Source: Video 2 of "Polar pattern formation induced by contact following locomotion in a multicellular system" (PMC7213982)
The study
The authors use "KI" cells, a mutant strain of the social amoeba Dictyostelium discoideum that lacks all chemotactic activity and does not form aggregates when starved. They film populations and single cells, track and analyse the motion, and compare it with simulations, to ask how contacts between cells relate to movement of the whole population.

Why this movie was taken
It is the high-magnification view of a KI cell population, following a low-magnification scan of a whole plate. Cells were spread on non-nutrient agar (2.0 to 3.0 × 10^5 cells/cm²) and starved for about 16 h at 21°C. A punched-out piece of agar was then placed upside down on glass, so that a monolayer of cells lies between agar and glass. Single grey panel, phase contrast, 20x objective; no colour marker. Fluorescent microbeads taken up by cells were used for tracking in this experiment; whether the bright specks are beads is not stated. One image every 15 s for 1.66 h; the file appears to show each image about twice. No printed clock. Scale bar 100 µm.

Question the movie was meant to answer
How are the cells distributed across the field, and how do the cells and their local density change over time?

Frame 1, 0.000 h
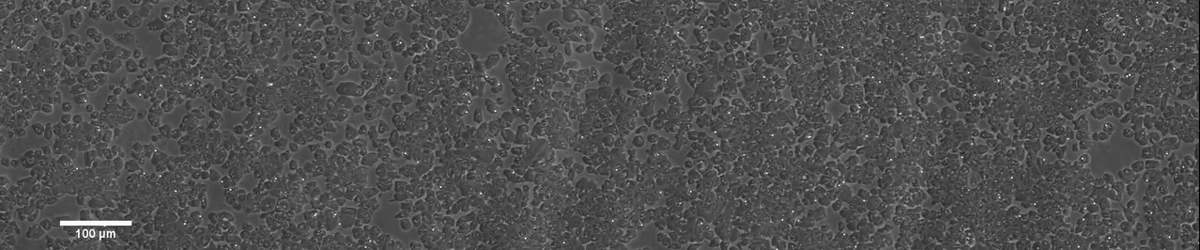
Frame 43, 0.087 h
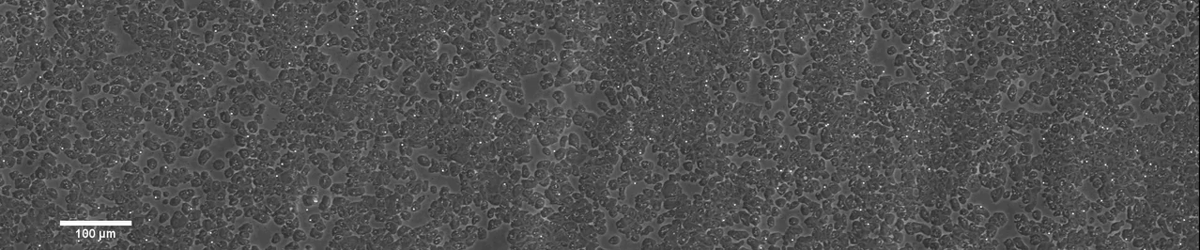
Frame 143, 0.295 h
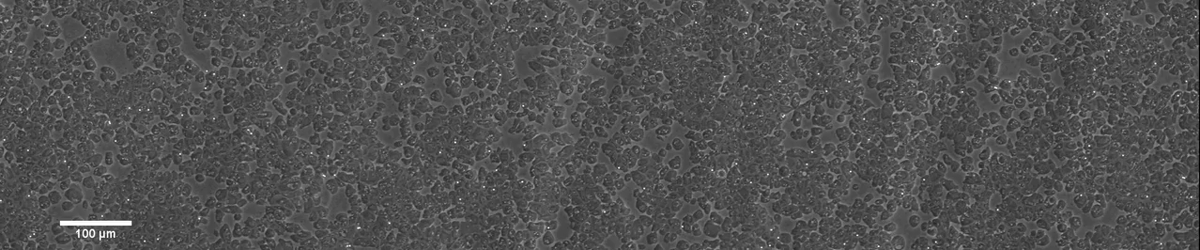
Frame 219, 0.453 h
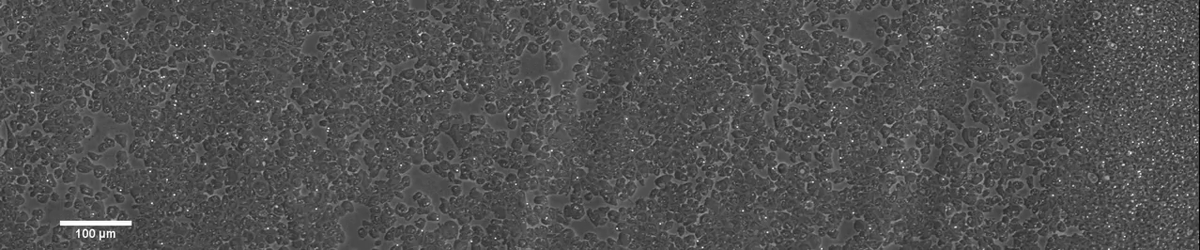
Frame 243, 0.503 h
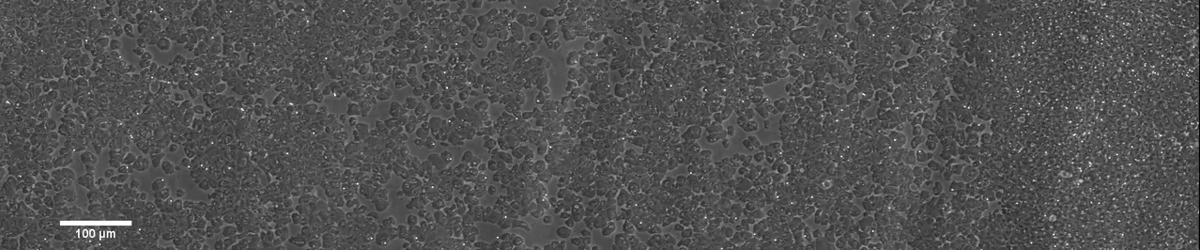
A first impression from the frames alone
More bare ground behind the band without an obvious loss of bright specks: cells may have become more compact. After the band, bare ground is clearly more extensive, which suggests fewer cells. Yet by eye the close-up holds at least as many bright specks in the wake (0.757-0.949 and 1.279-1.423 h) as before the band (0.046-0.283 h, often fewer than ten). Cells just behind the rear at 0.707-0.853 h also look rounder, darker and more separate, and many look flatter again by 1.279-1.516 h. Inference: part of the wake may be reduced spreading that recovers over tens of minutes, not just removal of cells. The speck comparison is rough and would also change with focus, thickness or deposition of speck-rich cells.

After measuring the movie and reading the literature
Cells may round briefly behind a moving band
In one film, ground behind a dense moving band of amoebae was barer in most places, and isolated cells just behind it looked about 9% smaller for under ten minutes, too brief and too weak to explain the bare ground, which peaks later and did not recur in the one other band filmed.

The decisive tests, counting nuclei and measuring membrane area or height, cannot be run: this is unmarked phase contrast of one band. What follows rests on open ground, specks and isolated outlines.

A dense band of non-chemotactic amoebae crosses the field. The first reader saw barer ground behind it without an obvious loss of specks, and suggested that cells had drawn in for tens of minutes.

The barer wake is there. Open ground rises from 5.8% to 12.0% in the same strips, in 45 of 54, greatest 12-30 minutes behind the rear. It is not purely a mark of the band: ground ahead also becomes barer, and at 50-60 minutes ahead and behind are 9.9% and 11.5%, though in different places. In the only other band movie the wake has less bare ground than the field ahead. This is a property of one field, not a rule.

The speck comparison does not carry the inference. Moving specks fall to 0.81-0.84, with intervals that reach no change, while covered ground falls to 0.92-0.95; two of five tiles rise and three fall. So crowding into smaller outlines is not needed. But depletion is not proved either: by 32-50 minutes specks are near their earlier count while open ground is still nearly doubled, the paper's bead plot shows a higher wake at one time and a dip at another, and an earlier study found nearly equal numbers of labelled cells entering and leaving.

On shape, isolated outlines are 135 µm² at 2-8 minutes behind (145 detections) against 149 ahead (576), and bright edges increase; both are back by about 10 minutes. When ground is barest, isolated cells have ordinary size, which speaks against compaction lasting tens of minutes. Even the brief effect is weak: it nearly disappears when all sizes are included, the first segmentation showed none, and texture in covered areas moved slightly the other way. Video 3 shows bright gaps peaking behind the rear but not returning to their earlier level.

Seen: barer ground in one wake, and a brief change in outlines and halos. Untested: cell number, spreading, and whether agar settling or phase edges cause the change. Cells inside clumps were not measured. My best account is uneven, drifting density with modest depletion, and perhaps a short rounding as cells leave the packed band. Source Figure 2, from this experiment, was not opened, only its legend. The nearest opened paper, PMC3725511, reports turnover but no outline recovery in the passages read. What is left as possibly new is small.

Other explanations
Reduced spreading lasting tens of minutes (first reader's): FOR, bare ground stays up at 32-50 min while specks are near their earlier count, and no speck loss is proved. AGAINST, isolated-cell area is 147 of 149 µm² at 8-25 min, when ground is barest; texture shows no smaller cells. About 10%. Cells inside clumps were not measured, so compaction there is not excluded.
Background drift alone: FOR, bare ground ahead doubles and nearly equals the wake at 50-60 min. AGAINST, the rise follows the rear diagonally, in 45 of 54 columns. About 25% as sole cause (part of the 60% above).
Agar lifted by the packed band then settling, or phase-contrast edge effects from newly separated cells, giving halo and apparent size: FOR, brightness and halo decay together. AGAINST, no direct test. About 50% for the brief change, and it could also be the cause of real rounding.
Granule visibility: in-band speck counts rise 2.9-5.7 fold depending on threshold, so specks are partly optical; stricter thresholds were used.

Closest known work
PMC3725511 (passages opened), nearest for cell number: labelled cells taken in and left behind nearly equal in 3 bands (17/17, 17/20, 18/20); cells left behind return to random motion. Differs: no cell outline or recovery time in the passages returned. PMC7213982 (source, opened): same movie, turnover, beads against position. PMC13710842 (passages opened): KI bands recruit in front and release behind; no wake cell area in the passages returned. PMC2873278, PMC7156592 (abstracts only): agar overlay flattens Dictyostelium; no band. Left as possibly new: only the weak outline and halo recovery within about 10 minutes, in one band.

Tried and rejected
Blob-minimum cell count: about 19.8 per strip everywhere, even in the packed band; failed its positive control, not used. First isolated-cell segmentation caught fragments of about 42 px² and showed no wake change (42-44); replaced in a check, which still misses many cells and draws some partial outlines. Texture wavelength detects the band (5.02 versus 5.6 px) but went slightly up in the wake, against compaction. Video 3 isolated-cell areas: too few, includes empty ground. Video 3 halo stays at 0.077 at the end, above 0.017-0.031 ahead, so it does not return to baseline; the sparse ground ahead confounds it. Hand counts in Video 3: borders too unclear, none reported. Video 3 bare mask misses open ground; only direction used. First bead script gave no output.

